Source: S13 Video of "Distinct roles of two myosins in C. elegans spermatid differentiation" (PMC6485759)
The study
The authors dissect spermatocytes from male worms into an optimised culture medium and film them live, in control and mutant strains, to test what two actin-based motors, non-muscle myosin II (NMY-2) and myosin VI (SPE-15), do as spermatocytes develop. In this species spermatids normally leave unneeded cell contents in a residual body.

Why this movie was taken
It shows cells lacking normal myosin VI. Two connected secondary spermatocytes come from a spe-15(ok153);him-5(e1490) male; ok153 is a deletion that truncates the motor domain of the SPE-15a isoform, and him-5 is the control background, used because it yields many males. Single panel, differential interference contrast (DIC) only, no fluorescent marker; grey shading shows cell shape and surface texture. Focus was adjusted as needed to stay on the middle of the cells. Stated interval 10 s for 2 h; the file seems to repeat frames, so distinct images may be about 20 s apart. The printed clock runs from 0 to 1:59:49. Scale bar 5 µm.

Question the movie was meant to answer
How do the shape and number of cell bodies change over two hours when myosin VI is defective?

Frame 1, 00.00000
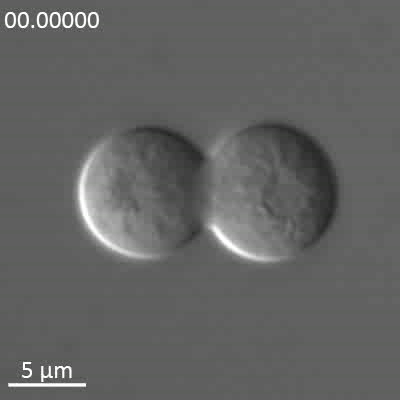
Two sister secondary spermatocytes, the products of meiosis I, are still paired and have not yet made any spermatids. In normal *C. elegans* males, each enters meiosis II, separates its chromosomes toward two poles, and then sorts its contents. Nuclei, mitochondria and the sperm-specific membranous organelles and MSP go to the budding spermatids, while actin, tubulin, ribosomes and other unneeded material stay behind in a central residual body. In the current model, an NMY-2 ring makes a furrow that does not close and helps the residual body expand, while an actin–SPE-15 ring then cuts each spermatid off [PMC8021524]. Myosin VI walks toward actin's pointed ends, opposite to most myosins. Here SPE-15a lacks an intact motor domain, so the movie tests which shape changes still happen without it.

At the start both cells are nearly spherical, about 9 µm across and similar in size, as expected after a symmetric first division. They meet across a region roughly 4–5 µm wide; DIC cannot show whether this is open cytoplasm or pressed membranes. Neither has a furrow, bud or residual body. Their cytoplasm is granular with organelles, and the smoother, grooved zone in one cell may be its nuclear or spindle region, though without a chromosome marker the meiotic stage remains uncertain.

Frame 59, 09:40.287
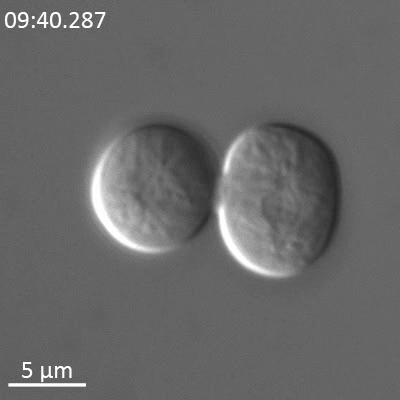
One sister has begun the elongation expected of anaphase II, and the link between the pair is narrowing. This leading sister lengthens at right angles to the pair's axis, slightly at first and mostly after about 5 min, from roughly 9.3 to 10.5 µm long and about 8 µm wide. A growing spindle pushing its poles apart would produce this, although chromosomes and microtubules are unmarked. There is still no cleavage furrow or bud.

The other sister stays round. Its rod-like organelles, probably mitochondria or membranous organelles, are arranged radially around a clearer centre, as they would be along microtubules; its spindle could be viewed nearly end-on, hiding elongation, or it may simply lag.

The connection stays broad until almost 5 min, then shrinks to about 2 µm as the facing edges become separate outlines. Actomyosin constriction, perhaps driven by NMY-2, or peeling apart of pressed membranes could explain this. Elongation and narrowing both begin without normal SPE-15a, suggesting its intact motor is dispensable for these early steps.

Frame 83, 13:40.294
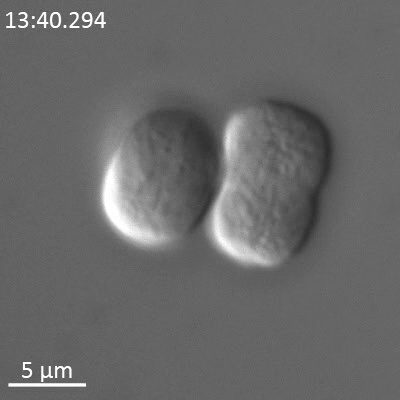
The elongating sister has begun a cleavage furrow, as expected for cytokinesis after anaphase II. Its sides flatten and notch at mid-length by about 11:40, are clearly indented on both sides by 12:20, and draw in to a waist of roughly 6 µm while the cell stretches to nearly 11 µm. Because the outer side indents too, pressure from the neighbour cannot explain it; an equatorial actomyosin ring, probably powered by NMY-2 and positioned by the spindle midzone, fits better. Furrow initiation therefore does not require an intact SPE-15a motor. The lobes are similar in size and organelles still span the waist, so neither a residual body nor visible sorting has appeared.

The other sister lags: its radial organelle pattern fades after about 12:20 and it becomes slightly oval. It may be starting anaphase with a spindle tilted out of the focal plane, or just rotating. The pair stays in contact, near the new furrow.

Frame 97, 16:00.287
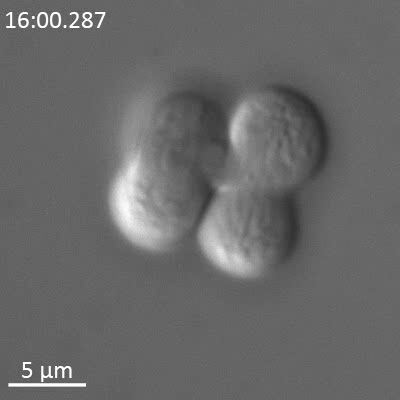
Both sisters are now dividing, so the lagging cell is only a few minutes behind. It stretches from an oval to about 10–11 µm, and by 15:20 its outer side notches between two lobes. One lobe is blurred, so its division axis is probably tilted out of focus; this supports the earlier tilted-spindle idea over simple rotation.

In the leading sister, the furrow deepens to a waist of roughly 4.5–5 µm as its halves round into similar 6 µm lobes, consistent with continued actomyosin constriction without an intact SPE-15a motor. Organelle streaks run lengthwise toward the waist, perhaps along spindle microtubules, while the waist itself looks smoother.

A small, smooth bulge, about 1.5–2 µm, emerges from about 14:20 on the inner side of the lagging cell, facing its sister's waist, and is distinct by 15:20. The control pair filmed the same way carries a similar stub where its sisters remain linked waist to waist, so this is probably the sisters' link. An early residual body or a pressure bleb remains possible, and DIC cannot show whether unneeded contents are being sorted there.

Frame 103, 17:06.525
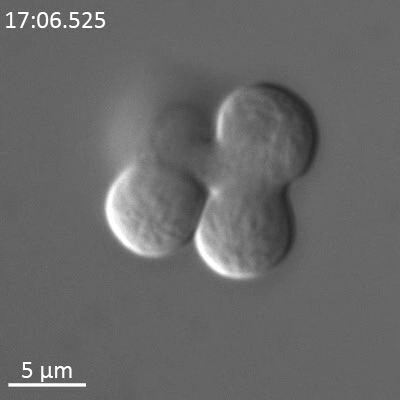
The lagging sister now proves to be well into cytokinesis, with one half rounded into a lobe about 6 µm across and the other tilted well out of focus. The refocus between 16:20 and 16:46 sharpens this lobe, so its abrupt appearance is not a sudden constriction. Still, its complete, rounded outline supports a tilted division axis with a deep furrow; whether the halves have separated cannot be seen.

The leading sister's waist stays near 4.5–5 µm, with little clear ingression in this minute. Its contractile ring may be slowing, or the new plane may cut a wider part of the furrow. Organelle streaks still run toward the smoother waist in the lower lobe, but no residual body has formed there.

Neighbouring lobes of the two sisters press into a flat interface about 2.5–3 µm long, with a visible boundary. The small bulge, still present at 16:20, drops out of view with the refocus, so its fate is unknown.

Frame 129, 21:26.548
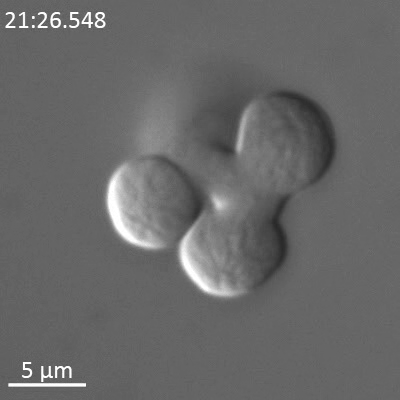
The leading sister's poles are moving apart while its waist narrows and lengthens into a smooth bridge, possibly the first sign of a shared central compartment. Its lobe centres separate from roughly 6.5 to 8 µm, and the waist thins from about 4.7 to under 4 µm, most clearly after 19:26. The contractile ring has therefore not stopped, as the earlier slowing might have suggested. Anaphase spindle elongation and actomyosin contraction could both contribute, still without an intact SPE-15a motor.

Organelle texture stays in the lobes, while smoother cytoplasm occupies the waist and extends toward the lagging sister. This could be early sorting into a residual body, but the zone is flat, has no complete outline, and may partly be the lagging sister's tilted half out of focus.

The lagging sister's focused lobe gains a clearer rounded edge on its inner side by 21:26. The flat contact between neighbouring lobes peels open from its outer end, probably because the diverging lobes pull away. No cell body has visibly detached from the cluster.

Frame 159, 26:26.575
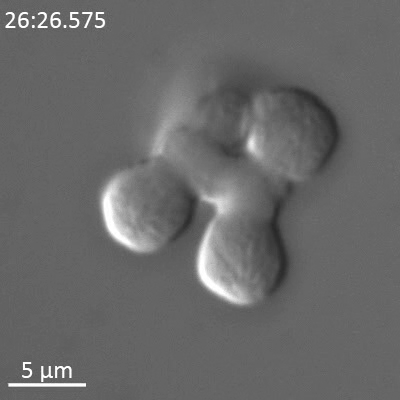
The four daughter lobes are now arranged around a smooth central compartment, the best sign so far that a residual body is forming between them. Smooth cytoplasm extends from the leading sister's bridge into the lagging sister as a band about 8–9 µm long and 3 µm wide, with edges that sharpen from about 24 min. This strengthens the earlier suggestion of a shared centre, though DIC cannot prove the cytoplasm is continuous. The lobes keep their granular texture, so organelles at least begin to be kept out of the centre without an intact SPE-15a motor.

The leading sister's lobe centres move from about 8 to 9 µm apart. Its lower lobe narrows into a pear shape with organelle streaks converging on the neck, possibly along microtubules. Its neck stays near 4 µm, so the lobe is far from release. This is already late: in the control pair filmed the same way, visible spermatids have complete boundaries against the residual bodies about 10 min after furrowing, whereas nearly 15 min have passed here.

Between 25:26 and 26:26 the lower lobe's gap with the lagging sister's focused lobe widens clearly. The lagging sister's second lobe comes partly into view by 25:26, supporting its tilted division; refocusing or rotation probably revealed it. No cell body has detached.

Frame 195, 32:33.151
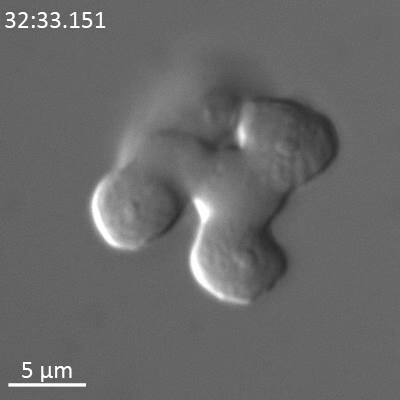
The residual body is still forming, but the budding spermatids are not pinching off. Between the lobes, the smooth compartment broadens from about 3 to 4 µm in its arm toward the lagging sister's focused lobe, mostly after 29:26. It now merges with that lobe along a softer boundary, although DIC cannot prove open cytoplasm. The lobes remain granular, so organelles still stay out of the centre without an intact SPE-15a motor.

The leading sister's lower lobe is a streaked pear until 32:06, with a neck that stays near 4 µm. A refocus between 32:06 and 32:33 then shows it as a bulb without streaks, so neither rounding nor microtubule reorganisation can be inferred from that change. The new plane also brings out central spots, about 1 µm, in this lobe and the lagging sister's focused lobe; a similar spot has been visible in the leading sister's other lobe since about 31 min. They are probably compact nuclei, as haploid spermatids should have.

From about 31 min that other lobe changes from round to a blunt dome with a broad, indistinct base. Cortical tension or partial backflow could cause this, but rotation might contribute. No cell body has detached.

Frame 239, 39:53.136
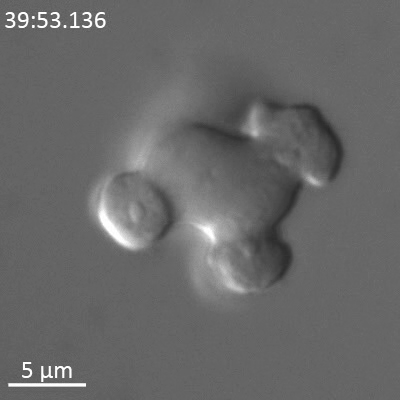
The residual body between the four lobes swells and rounds, while one spermatid's probable nucleus slides toward it instead of staying central. The residual body's edge loses its crease and becomes a smooth dome about 9 µm long and 6 µm wide, and the lagging sister's focused lobe falls from roughly 5.5 to 4.5 µm across. Cytoplasm entering from the lobes would explain both; normally NMY-2 is thought to power this expansion [PMC8021524]. Part of the shrinkage, especially in the leading sister's lower lobe, reflects tilt out of focus.

The leading sister's blunt lobe regains a boundary: by about 37:30 a notch has formed at its base, leaving granular content as an angular cap. Its round spot lies mid-lobe until about 35 min, then shifts to the base and sits on the residual body boundary by about 38–40 min, which suggests that the nucleus is not being held in the spermatid. The lagging sister's lobe keeps a central oval spot, about 1 µm, inside a nearly complete outline.

The lower lobe's neck stays near 4 µm, and no spermatid has visibly detached. DIC cannot follow what is sorted. In another spe-15 allele filmed in the same study, ribosomes remain partly in the spermatids, so a smooth centre need not mean complete sorting.

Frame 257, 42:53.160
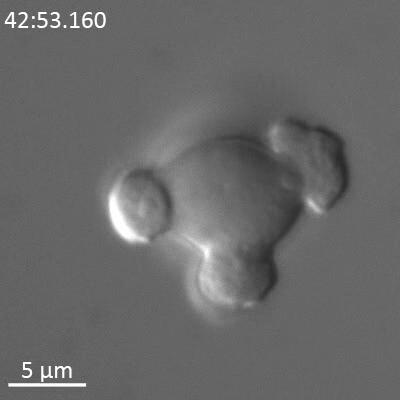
The residual body is rounding up while the spermatids stay attached, and one probable nucleus is entering it. From about 6 µm, the smooth centre thickens to nearly 7.5 µm while remaining about 9 µm long, and its free edge becomes an even arc. Cytoplasm entering from the lobes, plus cortical tension, would explain this; slight rotation of the cluster probably contributes.

The leading sister's angular cap draws into a thinner, curved plate, from roughly 3.5 to 3 µm thick, with a knob overhanging the residual body, clearest after 41:33. The faint round body, about 1 µm across, at its base is the spot that earlier lay inside this spermatid; by 41–43 min it lies on the residual body's side of the granular cap. If it is the nucleus, as its size and position suggest, it is being lost from the spermatid, which could happen if the neck never closes behind it. A vesicle remains possible without a DNA marker.

The lagging sister's focused lobe narrows from about 4.5 to 4 µm, keeping its probable nuclear spot, though tilt could account for this. The lower lobe's neck still measures about 4 µm. Control spermatids filmed the same way have had closed outlines for over 20 min by this time, so the stall fits loss of the SPE-15-dependent ring.

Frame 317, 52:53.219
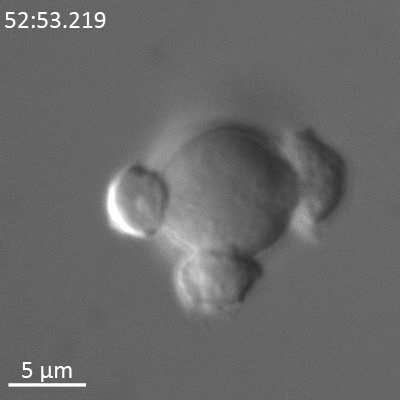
The residual body keeps rounding under cortical tension while its spermatids flatten against it as compact caps rather than separating. The smooth centre goes from about 9 by 7.5 µm to a nearly even sphere of 8.4 µm, so rounding rather than clear growth dominates.

The leading sister's lower lobe now follows its partner: between about 48 and 51 min it changes from a bulb to an angular cap about 5.5 µm wide and 4 µm deep. A crease sharpens across its base and a corner overhangs on one side. Yet its base still spans roughly 4 µm, supporting stalled constriction; tilt may add to the change. Its partner thins into a crescent against the residual body and loses its knob. The round body that left this partner lies just inside the residual body at about 48 min and then fades from focus.

The lagging sister's focused lobe barely changes and keeps its probable nucleus. Control spermatids at this age also have rough, angular surfaces but are already separate, so the angular shape is part of normal differentiation while the attachment is not.

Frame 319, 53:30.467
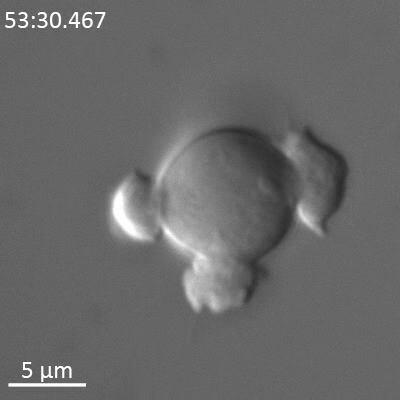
A refocus within these 37 seconds, rather than a sudden change, reveals how the spermatids are joined to the residual body: as broad-based caps, with no visible scission. The residual body now has a crisp, nearly circular outline, about 8.9 µm across in this plane, consistent with a tense cortex.

The lagging sister's focused lobe is a half-dome joined across a base of roughly 3 µm, so its earlier closed oval outline did not mean near release. The leading sister's lower lobe keeps a neck near 4 µm without the crease noted earlier, which now looks like weak evidence for partitioning. Its partner overhangs its attachment at two pointed corners.

These corners, and the lower lobe's ragged outer edge, contrast with the smooth sphere. Control spermatids are just as ragged at this age, so the rough surface is not a defect; slack membrane over packed organelles, after actin has left for the residual body, could explain it, but actin is unlabelled. The round spot about 1 µm wide inside the residual body lies beside the partner's base, where that spermatid's probable nucleus was last seen. It is therefore probably a missorted nucleus, though a vesicle cannot be excluded.

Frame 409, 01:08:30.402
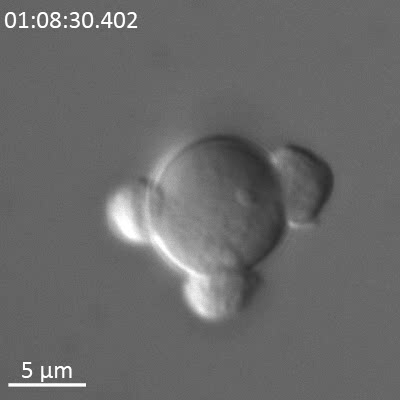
The spermatids are changing from angular caps to smooth, rounded ones while remaining against the residual body, so they are maturing in shape without visible release. The leading sister's lower spermatid loses its ragged edge first, by about 58 min. Its partner keeps pointed corners past 61 min, then draws them in, shortening from nearly 7 to about 5 µm by 68 min. Freed control spermatids lose their roughness at a similar age, mostly between 53 and 58 min, so this step does not seem to need separation. In normal sperm, fibrous bodies disassemble after the spermatids individualise and disperse MSP through the cytoplasm [PMC8299296]; loss of such stiff packing could explain the rounding, as could slight swelling, but MSP is unlabelled.

The residual body barely changes, at about 9 µm, suggesting bulk transfer is largely over. Its curved outline now runs across the lagging sister's spermatid base and partly across the lower one. This could mark improving partitioning, but tilted lobes overlapping the sphere would look the same. The internal spot persists, so the probable missorted nucleus stays in the residual body. The fourth spermatid cannot be identified.

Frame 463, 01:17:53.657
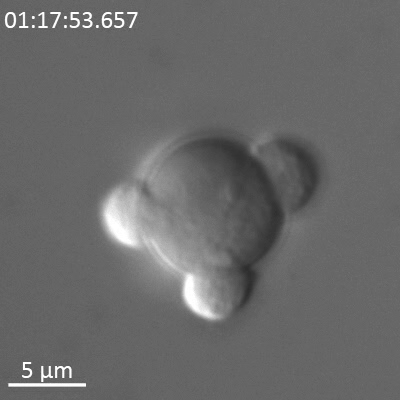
The spermatids finish rounding while staying against the residual body, so their shape matures further without visible release. The leading sister's upper spermatid changes most, losing its remaining corner between about 70 and 73 min and becoming a smooth dome about 5 µm across. Its sister spermatid is now a rounded bulb with a clean outer edge. The same softening in both fits loss of stiff internal packing, perhaps as fibrous bodies disperse MSP, though slight swelling is still possible and some smoothing of the upper spermatid comes from defocus.

The residual body holds at roughly 9 µm, supporting the view that bulk transfer is over. Its outline across the base of the lagging sister's spermatid disappears by about 73 min as focus shifts, leaving similar texture across a junction about 3.5–4 µm wide. The earlier outline was therefore probably overlap, not improving partitioning; DIC cannot exclude a thin membrane there. Release remains unseen, and the fourth spermatid is still unidentified.

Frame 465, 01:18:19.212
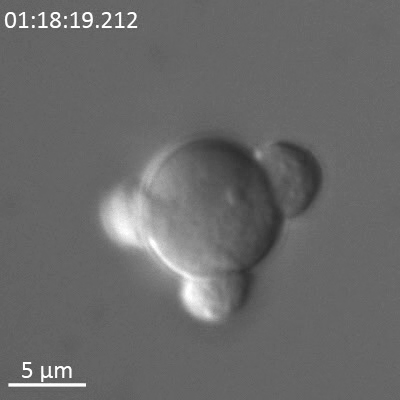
A focus change accounts for most of what differs over these 26 seconds, and the spermatids still sit against the residual body with no visible release. The residual body stays about 9 µm across with a crisp, almost circular outline, as a tense cortex around settled contents would give. The leading sister's upper spermatid is now sharp and remains a smooth dome about 5 µm across, so the rounding noted earlier is real and not just defocus.

The residual body's edge again crosses the bases of the lagging sister's spermatid and the lower spermatid as both blur. This supports overlap: these spermatids probably attach at a different height from the plane now in focus. The upper spermatid is more informative, because its outer edge and the boundary at its roughly 4 µm base are sharp together. A membrane may separate it there, but DIC cannot exclude an open bridge above or below. A small spot at that junction's corner could be a membrane remnant or vesicle.

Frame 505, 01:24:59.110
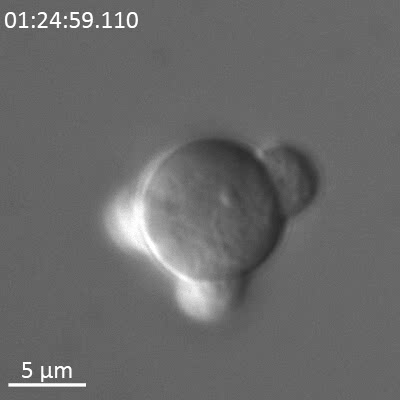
The cluster changes slowly: three identifiable spermatids stay against the residual body with none visibly released, and the residual body itself begins to creep outward. It widens from about 9.1 to 9.4 µm over nearly seven minutes, and its interior becomes more textured. The control residual body keeps a steady 7.4 µm and stays smooth over the same period, so this slow gain could be cytoplasm and organelles starting to return from the spermatids, although a shifting focal plane may account for part of it.

The residual body's edge gradually becomes a continuous arc past the lagging sister's spermatid and the lower spermatid, most clearly by about 85 min, while both spermatids blur. A drift of the focal plane toward the residual body's widest section explains this better than simultaneous scission, so their junctions remain unresolved. The upper spermatid also softens, and the small spot at its junction dims without any gap opening. Slight shifts of the spermatids around the sphere suggest the cluster rocks as one unit.

The internal spot, the probable missorted nucleus, persists. The fine streaks now visible around it could be returning granular material, or leftover cytoskeleton or membrane brought into focus.

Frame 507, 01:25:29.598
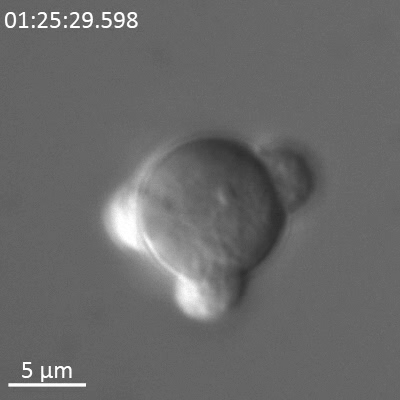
The cluster itself has not visibly changed in these 30 seconds, but a refocus shows that the lower spermatid is probably still broadly joined to the residual body. The residual body's edge, a continuous arc at the last time point, now breaks across that spermatid's base, leaving similar texture across a junction of about 4 µm. The edge also softens beside the lagging sister's spermatid as that cell sharpens, while the leading sister's upper spermatid blurs. The spermatids therefore sit at different heights around the sphere, and the earlier arc was overlap rather than scission.

Fine granular streaks in the residual body gather toward the lower spermatid's neck. They could be organelles leaking back through an open bridge, leftover microtubules or membrane spanning it, or folds in the surface above it; DIC cannot separate these. A neck as wide as it was an hour ago supports stalled constriction. Control spermatids of this age are smooth, separate spheres, so the stall fits loss of SPE-15 function, although one pair cannot prove it. The residual body is about 9.4 µm across and keeps its internal spot.

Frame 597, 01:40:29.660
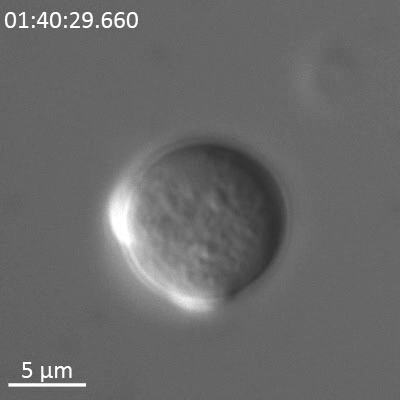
The spermatids now appear to be merging back into the residual body, as open bridges would allow once constriction fails. The leading sister's upper spermatid shrinks against the sphere and is nearly lost to view by about 95 min. Its partner flattens from a bulb projecting about 2.6 µm to a rim near 1 µm, fastest after about 90 min, and the lagging sister's spermatid becomes a shallow cap. Meanwhile the residual body widens from about 9.4 to 10.1 µm. Coarse granules are denser in the half next to the lower spermatid at about 90 min and fill the whole body by about 94 min, as cytoplasm and organelles returning through open necks would do.

Rotation or defocus could hide spermatids, but would not by itself enlarge the sphere; swelling remains possible. A faint, blurred round object nearby at 100 min could be a drifting cell, but no spermatid was seen leaving. In the control pair filmed the same way, the residual body stays smooth and near 7.4 µm to the end, and the spermatids remain separate. The regression therefore fits a role for SPE-15a in closing the necks.

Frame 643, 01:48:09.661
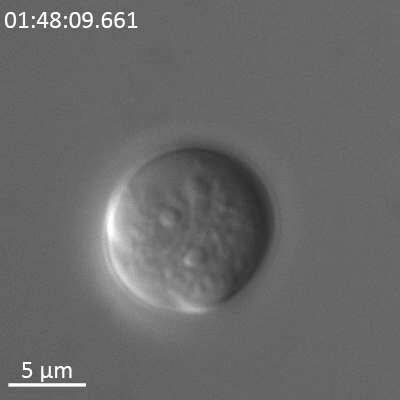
The remaining spermatids are sinking into one nearly round body, which strengthens the case that they are fusing back with the residual body. The leading sister's lower spermatid and the lagging sister's spermatid flatten gradually until only a slight rim and a shallow kink mark their places. Meanwhile the main body widens from roughly 10.3 to 10.7 µm. Two separate 9 µm spermatocytes would together fill a sphere of about 11 µm, so this body already holds most of their original volume and no swelling need be assumed. That makes hidden or lost spermatids less likely.

Three round bodies, about 1–1.3 µm each, are distinct inside by about 106 min; the uppermost then softens. The uppermost is the spot that left a spermatid about an hour earlier, while the other two become distinct only now, as the spermatids are absorbed. All match the probable nuclei seen earlier, so several nuclei may now share one cytoplasm, although vesicles are possible without a DNA marker and a focus shift contributes. Mixed granules surround them, as if sorting were being undone. No spermatid is seen leaving, which suggests that separation fails or reverses after budding when SPE-15a is truncated.

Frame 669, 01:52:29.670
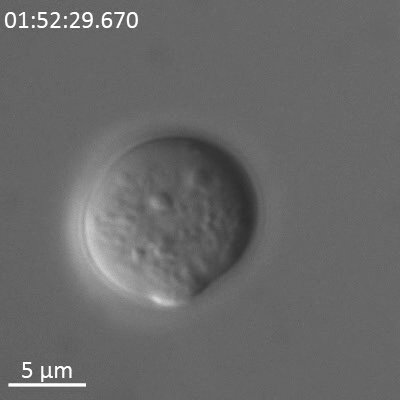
The cell bodies stay merged as one, but the last spermatid remnant has not been smoothly absorbed. The lagging sister's spermatid loses its shallow kink between about 108:50 and 110:30, leaving an even curve there, as completed merging would produce, though rolling out of profile would look the same. At the leading sister's lower spermatid the reverse happens: from about 110 min one flank straightens, and by 112 min it turns slightly concave beside a blunt corner. Rotation may be bringing its remaining cap into view, or uneven cortical tension may be deforming it. It resembles the earlier angular caps, so this patch of surface may still differ mechanically from the rounder cortex.

The body measures about 11 µm across, only slightly more than before, and its mixed granules stay unsorted. One probable nucleus remains distinct, while the lower one fades by about 111 min, probably by leaving focus. No spermatid is released, so failed separation still fits.

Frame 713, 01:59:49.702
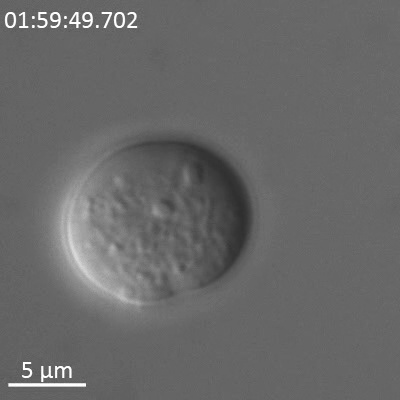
The cluster ends the two hours as one cell body, with its last spermatid remnant flattened further but not fully erased. The blunt corner at the leading sister's lower spermatid softens between about 113 and 116 min, and its straight flank becomes a shallow notch beside a broad, low bulge. Cortical tension evening out the surface would do this, though rotation could also turn the cap out of profile. The body becomes slightly oval, from about 11 µm across to 11.9 by 10.6 µm. If it is roughly ellipsoidal, this is close to the combined volume of the two 9 µm starting spermatocytes, as expected if nearly everything has merged back without loss or much swelling.

The central probable nucleus persists, and a second round body sharpens again on one side by about 118 min among mixed granules, in the position of the one that had softened earlier. Several nuclei probably share this cytoplasm; vesicles remain possible. Control cells filmed the same way end as separate smooth spermatids beside a smooth 7.4 µm residual body. In this pair, budding and coarse sorting began with truncated SPE-15a, but no free spermatid was seen. This supports myosin VI closing the spermatid necks, although one mutant pair cannot show how often this happens.

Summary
Normally, an NMY-2 furrow that does not close helps the residual body expand, polarised sorting leaves unneeded material there, and an actin–SPE-15 ring cuts the spermatids off [PMC8021524]. This pair completed the early steps with truncated SPE-15a. The two round sisters, about 9 µm each, elongated (about 5–16 min) and furrowed (from 11:40 in the leader). Smooth cytoplasm gathered between granular lobes by 26 min and swelled and rounded into a shared residual body of about 9 µm by 53 min. The best-resolved neck stayed near 4 µm, and one spermatid's probable nucleus slid into the residual body (about 35–48 min). Spermatids became angular caps, then smooth domes (58–73 min), and none was seen to separate. The residual body crept outward from about 78 min; from about 90 min the spermatids flattened into it as it turned granular, ending as one body of 11.9 by 10.6 µm, close to the volume of both starting cells. Regression through open bridges is the likeliest cause. Myosin VI probably closes the necks, while furrowing, residual body expansion and coarse organelle sorting can begin without its intact motor.

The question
Largely answered for this pair. Two joined round cells (0 min) become a cluster of three sharp lobes plus a blurred fourth (21:26), then three identifiable spermatids around a residual body (52:53, 84:59), and finally one large, nearly round body (1:59:49). Number therefore rises to about five connected compartments, then falls to one. In the control pair filmed the same way, visible spermatids have closed boundaries about 10 min after furrowing and stay separate to two hours, while the residual body remains smooth and near 7.4 µm. The contrast points to failed scission in the mutant. DIC cannot distinguish open bridges from closely pressed membranes, the fourth spermatid was lost from view, and one mutant pair cannot show how often this happens.

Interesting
1. Sorting is incomplete, then seems to reverse. The residual body's texture roughly doubles between about 78 and 107 min, with granules first denser beside a spermatid neck, while the control's stays smooth. In another spe-15 allele filmed in the same study, ribosomes never fully leave the spermatids. Organelles may need a closed neck to stay apart. Fairly sure of the texture change; focus contributes. Test by filming mitochondria and ribosomes together, with photobleaching across the necks.

2. A probable nucleus leaves its spermatid for the residual body before any merging. The spot can be followed from mid-lobe to the boundary and just inside, and is then seen in the residual body for much of the next hour. Myosin VI may help hold nuclei in spermatids, or an open neck may simply let one drift. Fairly sure of the movement, less of its identity. Test with a histone marker in spe-15 mutants.

3. Spermatids change from angular to smooth (58–73 min) while still attached, and freed control spermatids do so at a similar age (53–58 min). Maturation, possibly fibrous-body disassembly, may run on a clock independent of release. Fairly sure of the shape change, unsure of the cause. Test with live MSP imaging.

